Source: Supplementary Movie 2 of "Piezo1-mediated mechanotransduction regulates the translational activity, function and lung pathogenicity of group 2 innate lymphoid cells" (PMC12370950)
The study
The authors ask whether group 2 innate lymphoid cells (ILC2s), immune cells resident in the lung, sense mechanical force through Piezo1, a mechanosensitive ion channel. They use mechanical stimulation, the Piezo1 agonist Yoda1, inhibitors, knockdown and knockout mice.

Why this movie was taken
It belongs to the live calcium imaging of cultured mouse lung ILC2s, and is the Yoda1 (5 µM) condition with the calcium chelator BAPTA (2 mM in the methods); a companion movie shows Yoda1 without BAPTA. Cells are loaded with CAL-520 AM, a dye that fluoresces more when intracellular calcium rises, and sit on a poly-L-lysine-coated chamber. Single panel, confocal, 488 nm excitation. Colour is an intensity scale from 0 (purple) to 4095 (red), not different markers. The methods give about 1 frame per second; no clock is printed, and the moment Yoda1 is added is not stated. Scale bar 100 µm.

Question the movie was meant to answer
How does the calcium signal in ILC2s behave over time with Yoda1 when BAPTA is present?

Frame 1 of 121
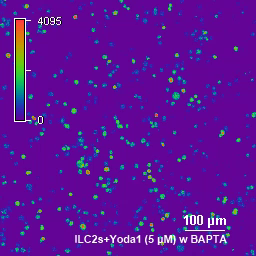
Group 2 innate lymphoid cells (ILC2s) normally keep cytosolic calcium near 100 nM, against roughly millimolar calcium outside, using pumps in the plasma membrane and ER. Piezo1 is a trimeric cation channel in the plasma membrane. Membrane tension opens it, and calcium runs down that steep gradient; in lymphocytes, such rises can drive calcineurin–NFAT signalling and cytokine production. Yoda1 favours Piezo1's open state, so it can stand in for force. BAPTA at 2 mM is probably the membrane-impermeant form, which would bind most of the calcium in the medium and sharply reduce the gradient for entry. The test is therefore whether a Yoda1 signal needs outside calcium or can be fed from stores.

At this point the population is heterogeneous. Most of the small, round ILC2s, about 10 µm across and lying singly or in loose clusters, give low to middling CAL-520 signal, while a scattered minority are already near the top of the scale. Bright cells sit beside dim ones, so nothing suggests a coordinated response. The bright cells may have high calcium from spontaneous activity or damage, but CAL-520 is a single-wavelength dye, so uneven loading or focus could also explain them. A few bodies about 20 µm across are probably larger cells or tight aggregates. Since the moment of Yoda1 addition is unknown, this is a starting reference, not a proven resting baseline.

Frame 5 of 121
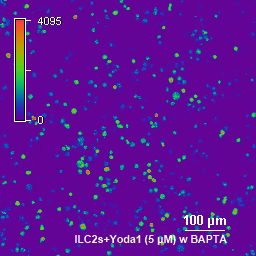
The ILC2s hold their calcium steady over these roughly four seconds. The same cells stay bright and the same neighbours stay dim, and the small differences in individual cells are no larger than frame-to-frame flicker. No cell shows a clear rise or fall, and no wave passes through the clusters.

This persistence says something about the bright minority. A brief spontaneous calcium spike would probably have begun to change shape over a few seconds, although slower transients could still look flat. Sustained high calcium, as in a damaged cell, or simply heavier CAL-520 loading therefore fits better than rapid spiking, but cells near the top of the scale would hide further increases.

The flat signal cannot yet be credited to BAPTA. If Yoda1 is already present, blocked entry would look like this, but so would cells that have not yet received the agonist.

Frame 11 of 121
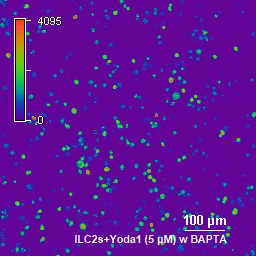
The ILC2s still hold their calcium steady, now about ten seconds into the recording. Dim and bright cells alike keep their CAL-520 levels, and the slight flickers in a few of the brightest cells reverse or stay within frame-to-frame noise. The cells also stay in place, as expected on poly-L-lysine, so this stability is not hiding cells that moved in and out of focus.

A flat signal means that calcium entering the cytosol, by leak or from the ER, is matched by the pumps that remove it. There is no sign of a large release from stores, which would probably lift many cells within seconds if the agonist were triggering it. Nor is there a general decline. Removing outside calcium can slowly drain cells and their stores, but that usually takes minutes, so ten seconds is too short to judge. Whether Yoda1 is already acting remains unknown.

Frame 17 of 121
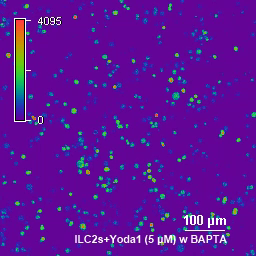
The ILC2s still show no calcium response about sixteen seconds in. Dim cells stay dim, the bright minority keeps its rank, and the small dips and recoveries in a few bright cells are no larger than the flicker between neighbouring frames. The typical cell is within 1% of its starting signal. Clustered cells behave like single ones, so there is also no sign of a signal passing between neighbours.

This quiet stretch should probably be read as baseline rather than as a blocked response. In the same authors' recordings of ILC2s given Yoda1 without BAPTA, the cells also lie quiet at first and begin to rise only about 12 to 18 seconds in, directly after a sudden disturbance of the whole image that probably marks the addition. No such disturbance has yet appeared here. If the agonist were nevertheless already on these cells, the absence of recruitment among the many dim ones, which have ample room to brighten, would fit BAPTA having removed the calcium that open channels would carry, and would not show that the channels are closed.

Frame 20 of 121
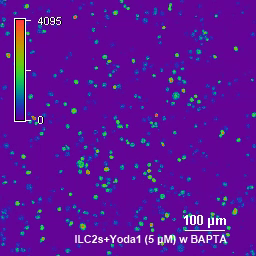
A sudden fluid movement probably sweeps over the ILC2s at about nineteen seconds, while their calcium stays unresponsive: bright cells keep their rank, dim ones are not recruited, and clusters do not brighten together.

Several loosely held cells change place between one frame and the next, in widely separated parts of the field. Left of the field's centre, a dim cell beside a persistent neighbour disappears, and a larger body below it loses most of its signal along with the faint cells at its side. Far away, near the lower right edge, one of two touching bright cells shifts about 5 µm off its partner. At the left, a dim cell appears next to a bright attached cell where there was none. Pumps would be unlikely to erase a whole cell's CAL-520 signal that quickly, and calcium would not displace cells. Cells lifting away, sliding or drifting fits better, so the statement that cells stay in place holds for most, but not all.

Because these changes share a single moment, they have one cause, and the likeliest is solution being added. In the companion recordings without BAPTA, a similar sudden disturbance comes just before the calcium rise. This is therefore the best candidate for the arrival of Yoda1, although the recording does not mark it.

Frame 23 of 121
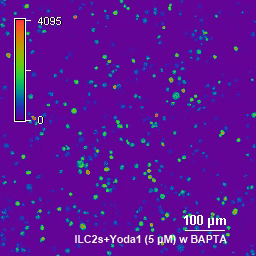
The attached ILC2s still do not raise their calcium about 22 seconds in, although the fluid around them is now moving. Dim cells stay dim, and the typical cell gives about 3% less CAL-520 signal than at the start.

The fluid carries loose cells along. At the left, the dim cell that had just come into view passes a brighter attached cell and continues on the far side, covering about 45 µm in three seconds. A second dim cell moves in the same general direction lower down. Lymphocytes typically crawl at around 10 µm per minute, so about 15 µm per second means passive carriage, not migration, and this strengthens the reading that solution was added about three seconds ago.

If that solution carried Yoda1, the silence now has meaning. In the companion recording without BAPTA, about two fifths of the cells had brightened by half or more within some four seconds of the start of their rise; here none has. Flow can also stretch membranes and open Piezo1, yet the attached cells around the drifting ones show no rise. Both fit entry being blocked by BAPTA. The slight shared dip could be a focus step caused by the addition, or a real small fall in calcium.

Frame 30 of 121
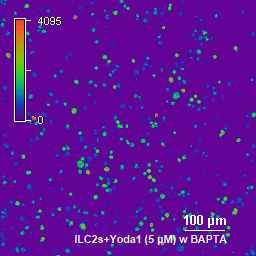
The ILC2 population still shows no calcium rise about 29 seconds in, roughly ten seconds after the fluid disturbance. Dim cells with ample room to brighten stay dim and clusters do not rise together. In the companion recording without BAPTA, about ten seconds into the rise the typical cell had doubled its CAL-520 signal. Here the typical attached cell is about 5% below its starting level. That small drop set in with the disturbance, so a slight focus change may explain it; calcium loss into a calcium-poor medium is possible too.

The fluid is settling. The drifting cell at the left covers only about 30 µm in these seven seconds, slowing to roughly 2 µm per second, and the second drifter, lower down, nearly stops. Both brighten as they slow, as expected of cells sinking into the focal plane, rather than resident cells switching on.

A single bright ILC2 to the right of the large lower-left body looks brighter than seven seconds ago, but it only regains its earlier level, and its immediate neighbours do not follow. If Yoda1 arrived with the disturbance, ten seconds of silence favours blocked entry.

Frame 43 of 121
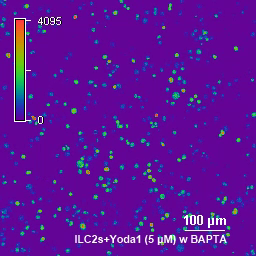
The attached ILC2s still show no shared calcium response about 42 seconds in: dim cells with room to brighten stay dim, and small rises and dips among bright cells run in opposite directions, as flicker does. The typical cell stays about 5% below its starting level without falling further, so pumps still seem to match leak.

One cell to the left of the large lower-left body does change. It is the drifting cell, which can be followed frame by frame: it moves a last 12 µm or so and comes to rest at about 41 seconds. Its CAL-520 signal rises unevenly over the interval by more than half, into the upper half of the scale at its brightest point. Settling or rolling into the focal plane as it lands explains this best, since the second drifter also brightens as it stops. A calcium rise in this one cell is not excluded.

Farther down, another loose cell arrives at about 35 to 39 seconds and lies against an attached neighbour as a faint elongated signal. Drift otherwise dies away, so the disturbance at about nineteen seconds was brief.

More than twenty seconds after that disturbance, the silence fits blocked entry, if Yoda1 came with it.

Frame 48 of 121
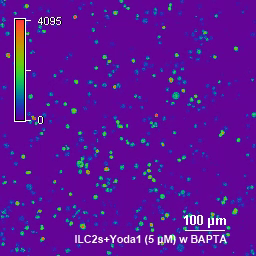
The attached ILC2s still show no calcium response about 47 seconds in. Dim cells are not recruited, clusters do not rise together, and the few bright cells that dip slightly are offset by others that hold or edge up, such as one near the lower left corner. The typical cell holds about 5% below its starting signal.

The newly landed cell left of the large lower-left body brightens a little more up to about 45 seconds, without moving, and then holds. Because its position is now fixed, the last part of this rise could be calcium, but sinking or rolling slightly in depth would look the same, and no neighbour follows it.

The steadiness of the bright minority bears on why they are bright. A cell with a torn membrane should lose its dye and fade. These cells keep their CAL-520 signal, which makes gross membrane damage less likely than I suggested earlier and favours heavier dye loading or intact cells with raised calcium.

The faint elongated signal in the lower part of the field stays where it settled, so no further drift is apparent and the fluid seems calm.

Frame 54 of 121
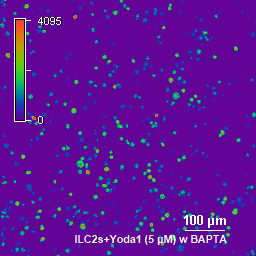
The attached ILC2s still show no calcium rise about 53 seconds in. Dim cells are not recruited, clusters do not rise together, and the bright minority keeps its rank. One bright cell of a pair toward the right edge edges upward, but by no more than flicker, and its partner does not follow. The landed cell left of the large lower-left body stays bright, and the elongated signal low in the field stays in place.

The silence also bears on a second entry route. In lymphocytes, emptying the ER normally opens Orai channels, which admit outside calcium, and in human endometrial stem cells this store-operated route adds to the Yoda1 rise [PMC8998223]. BAPTA in the medium would curb that route as well as Piezo1, so a flat signal under BAPTA cannot by itself show which channel would have carried the calcium. That requires the inhibitor and knockout experiments.

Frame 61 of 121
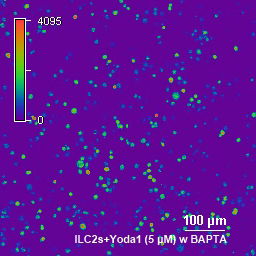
The attached ILC2s still show no calcium rise about a minute in, halfway through the recording and some forty seconds after the fluid disturbance. Dim cells are not recruited, clusters do not rise together, and the bright minority keeps its rank. The typical cell's CAL-520 signal has held about 5% below its starting level for half a minute. One larger bright body near the lower right edge edges upward, but its surroundings do not follow, and a small focus change or flicker would look similar. No loose cells drift through now, so the fluid is calm.

The silence concerns calcium only. Piezo1 is a non-selective cation channel that also passes sodium and potassium, so channels held open by Yoda1 could still carry current and depolarise these cells without CAL-520 reporting it. With outside calcium bound by BAPTA, a flat trace is what open channels without available calcium would give. Cells that have not met Yoda1 would look the same, although the disturbance at about nineteen seconds makes that less likely.

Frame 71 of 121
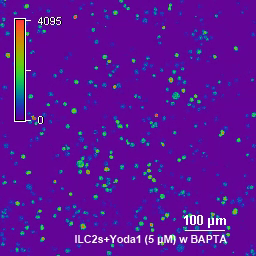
The attached ILC2s still show no calcium response about 70 seconds in: dim cells are not recruited, clusters do not rise together, and the bright minority keeps its rank. The larger bright body near the lower right edge, which had edged upward by the last note, has slipped back, so that was flicker or focus rather than the start of a calcium rise. The cells now hardly move, in keeping with calmer fluid.

The typical cell is now about 6% below its starting CAL-520 signal. A drift this small, whether from bleaching, focus or calcium, could not hide a response like that in the companion recording without BAPTA, where the typical cell more than doubled. One caveat concerns where BAPTA acts. If it is the impermeant form, as I assumed, the cells' own stores could still have produced a visible release, and none appears; human endometrial stem cells in calcium-free medium likewise showed no release with Yoda1, though thapsigargin then showed that their stores were full [PMC8998223]. If some BAPTA were inside the cells, it would also blunt store release, and the silence would say less about entry.

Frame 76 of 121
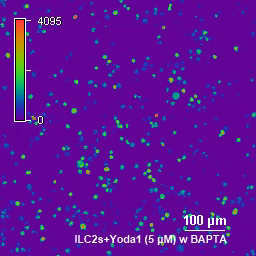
The attached ILC2s still show no calcium rise about 75 seconds in: dim cells are not recruited, clusters do not rise together, and the bright minority keeps its rank. The cells also stay in place, so the fluid still seems calm.

The larger bright body near the lower right edge is slightly brighter again, after edging up and slipping back earlier. Repeated rises could in principle be slow calcium release and reuptake by its stores. With outside calcium bound, such cycles would be expected to run down, because each release loses some calcium through the plasma membrane pumps and little returns. The change is small and no neighbour shares it, so flicker or a slight focus shift remains the better reading.

Nearly a minute after the fluid disturbance, the population's silence continues to fit blocked entry, provided that disturbance was the addition of Yoda1.

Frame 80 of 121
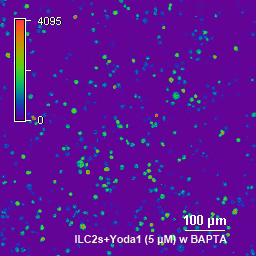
The attached ILC2s still show no calcium rise about 79 seconds in: dim cells are not recruited, clusters do not rise together, and the bright minority keeps its rank. One already bright cell, up and left of the field's centre, edges toward the top of the scale, but its dim neighbour does not follow and the step is within flicker. The larger body near the lower right edge no longer rises, which further weakens the idea of slow store cycling there.

How completely BAPTA stops entry depends on the medium, which is not given here. BAPTA binds calcium about one to one with an affinity near 0.2 µM. In a medium with 0.4 mM calcium, 2 mM BAPTA would leave roughly 50 nM free, below resting cytosol; with 1.8 mM calcium it would leave a couple of micromolar, still an inward gradient. Entry through open Piezo1 would then be cut drastically rather than strictly to zero, and the pumps could clear such a trickle unseen.

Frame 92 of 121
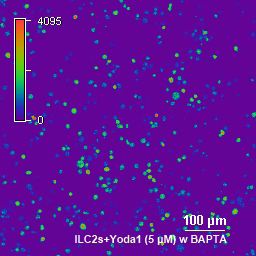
The attached ILC2s still show no calcium rise about 91 seconds in; instead the typical cell's CAL-520 signal slips from about 6% to nearly 10% below its starting level. Dim cells are not recruited, clusters do not rise together, and the bright minority largely keeps its rank. The bright cell up and left of the field's centre, which had edged toward the top of the scale, shows no further rise, so that step was flicker rather than the start of a transient.

The slow dimming is shared by most cells. It fits mild bleaching, a slight loss of focus, or calcium and stores running down slowly in a calcium-poor medium, and the movie cannot choose between them.

A response is unlikely to have been missed between frames. In the companion recording without BAPTA, the rise took about thirty seconds to peak, involved roughly three quarters of the cells and lasted for the rest of the recording, so one frame per second would catch it. Weak activation of Piezo1 in resting, round cells is also an unlikely reason for the silence, because ILC2s responded strongly there.

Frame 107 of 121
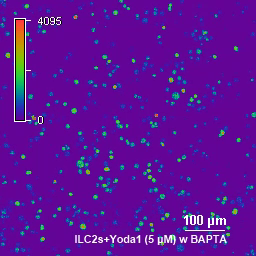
The attached ILC2s still show no calcium response about 106 seconds in: dim cells are not recruited and clusters do not rise together. The typical cell's CAL-520 signal is about 9% below its starting level, with nine cells in ten lower than at the start. One bright cell in the short chain below and right of the field's centre brightens briefly and falls back, while its neighbours do not follow, so this is flicker rather than a transient. The cells stay in place, so drift is not hiding a response.

Bleaching cannot be told from a true fall in calcium with this dye alone, and slow bleaching could also offset a slow calcium rise. Neither could hide a brisk Yoda1 response like that in the companion recording without BAPTA. The frames also contain no late stimulus, such as an ionophore with calcium restored, to prove that these particular cells and their dye can respond. Blocked entry remains a good fit, with the companion as its main support.

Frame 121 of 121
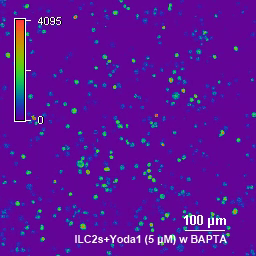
The attached ILC2s show no calcium rise to the end, about two minutes in. Dim cells with room to brighten are never recruited, and clusters do not rise together. What the population does show is a slow, shared dimming: the typical cell ends about 13% below its starting CAL-520 signal, more than nine in ten are lower, and a bright cell right of the large lower-left body is among them. A slight brightening below and right of the field's centre is within flicker.

So, for about 100 seconds after the fluid disturbance that probably brought Yoda1, the cells do not respond, whereas without BAPTA the companion cells rose within seconds. The likeliest reading is that the Yoda1 signal needs outside calcium and that stores do not supply it. The slow dimming leaves open whether stores or cytosol run down a little; bleaching and focus are equally possible. The movie alone cannot show that Piezo1 opened, or exclude unresponsive cells.

If a little calcium stays free in the medium, leaky cells could stay bright, since CAL-520's affinity is a few hundred nanomolar, so only their dye retention argues against gross damage.

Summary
ILC2s keep cytosolic calcium low by pumping it out against a steep inward gradient. Piezo1, opened by tension or favoured open by Yoda1, would let calcium in, and BAPTA in the medium should remove most of the calcium available to enter. CAL-520 reports the result in each cell.

At the start, most cells were dim to middling and a scattered minority bright, and for about 19 s nothing changed. Then, within one frame, loose cells in several parts of the field vanished, shifted or appeared. Two were carried along at up to about 15 µm per second, slowing to rest by about 41 s; another arrived at about 35 to 39 s. This brief fluid movement is probably the addition of Yoda1. Attached cells did not respond: dim cells were not recruited and clusters never rose together. The bright signal left of the large lower-left body is one of the drifting cells, which landed and brightened.

The population did dim. The typical cell fell about 3 to 5% around the disturbance, held near there until about 80 s, and ended about 13% below its start, with more than nine in ten cells lower.

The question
With BAPTA present, the ILC2s show no shared calcium rise at any time, only a small, slow decline.

The authors' other movies give this meaning. Without BAPTA, a sudden disturbance at about 14 to 18 s is followed by a rise in roughly three quarters of cells, to about 2.6 times baseline in the typical cell some 30 s later (its caption says 5 µM Yoda1, although its on-screen label reads 0 µM). Recordings at 1, 5 and 25 µM also rise, from about 12 s, while 0 µM stays without a rise. So silence here fits Yoda1's signal depending on outside calcium, with no visible release from stores, as reported in another cell type [PMC8998223]. The frames still do not mark the addition, show that Piezo1 opened, or prove that these cells could respond. Linking the signal to Piezo1 needs inhibitors, knockdown or knockout.

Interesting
The bright minority stays bright for two minutes. These may be more heavily loaded cells, or a subset with raised calcium; brief spikes are unlikely. I am confident of the persistence, not the cause. A ratiometric dye with viability and activation markers would separate these.

Nearly all cells dim slightly. This could be slow calcium loss into calcium-poor medium, bleaching, or focus change. Cells in the 0 µM recording dimmed less, by about 4%, but in a different well, so my confidence in any cause is low. A calcium-insensitive dye, and vehicle with and without BAPTA, would test it.

The drifting cell brightens as it lands, and a little more by about 45 s while already still; it then holds to the end. I am confident that it is one cell. Settling into focus is more likely than an isolated store release, because a second drifter also brightened as it stopped and the signal lasted over a minute with little outside calcium. Imaging in depth with a membrane label would decide, and emptying stores beforehand with thapsigargin would test release.

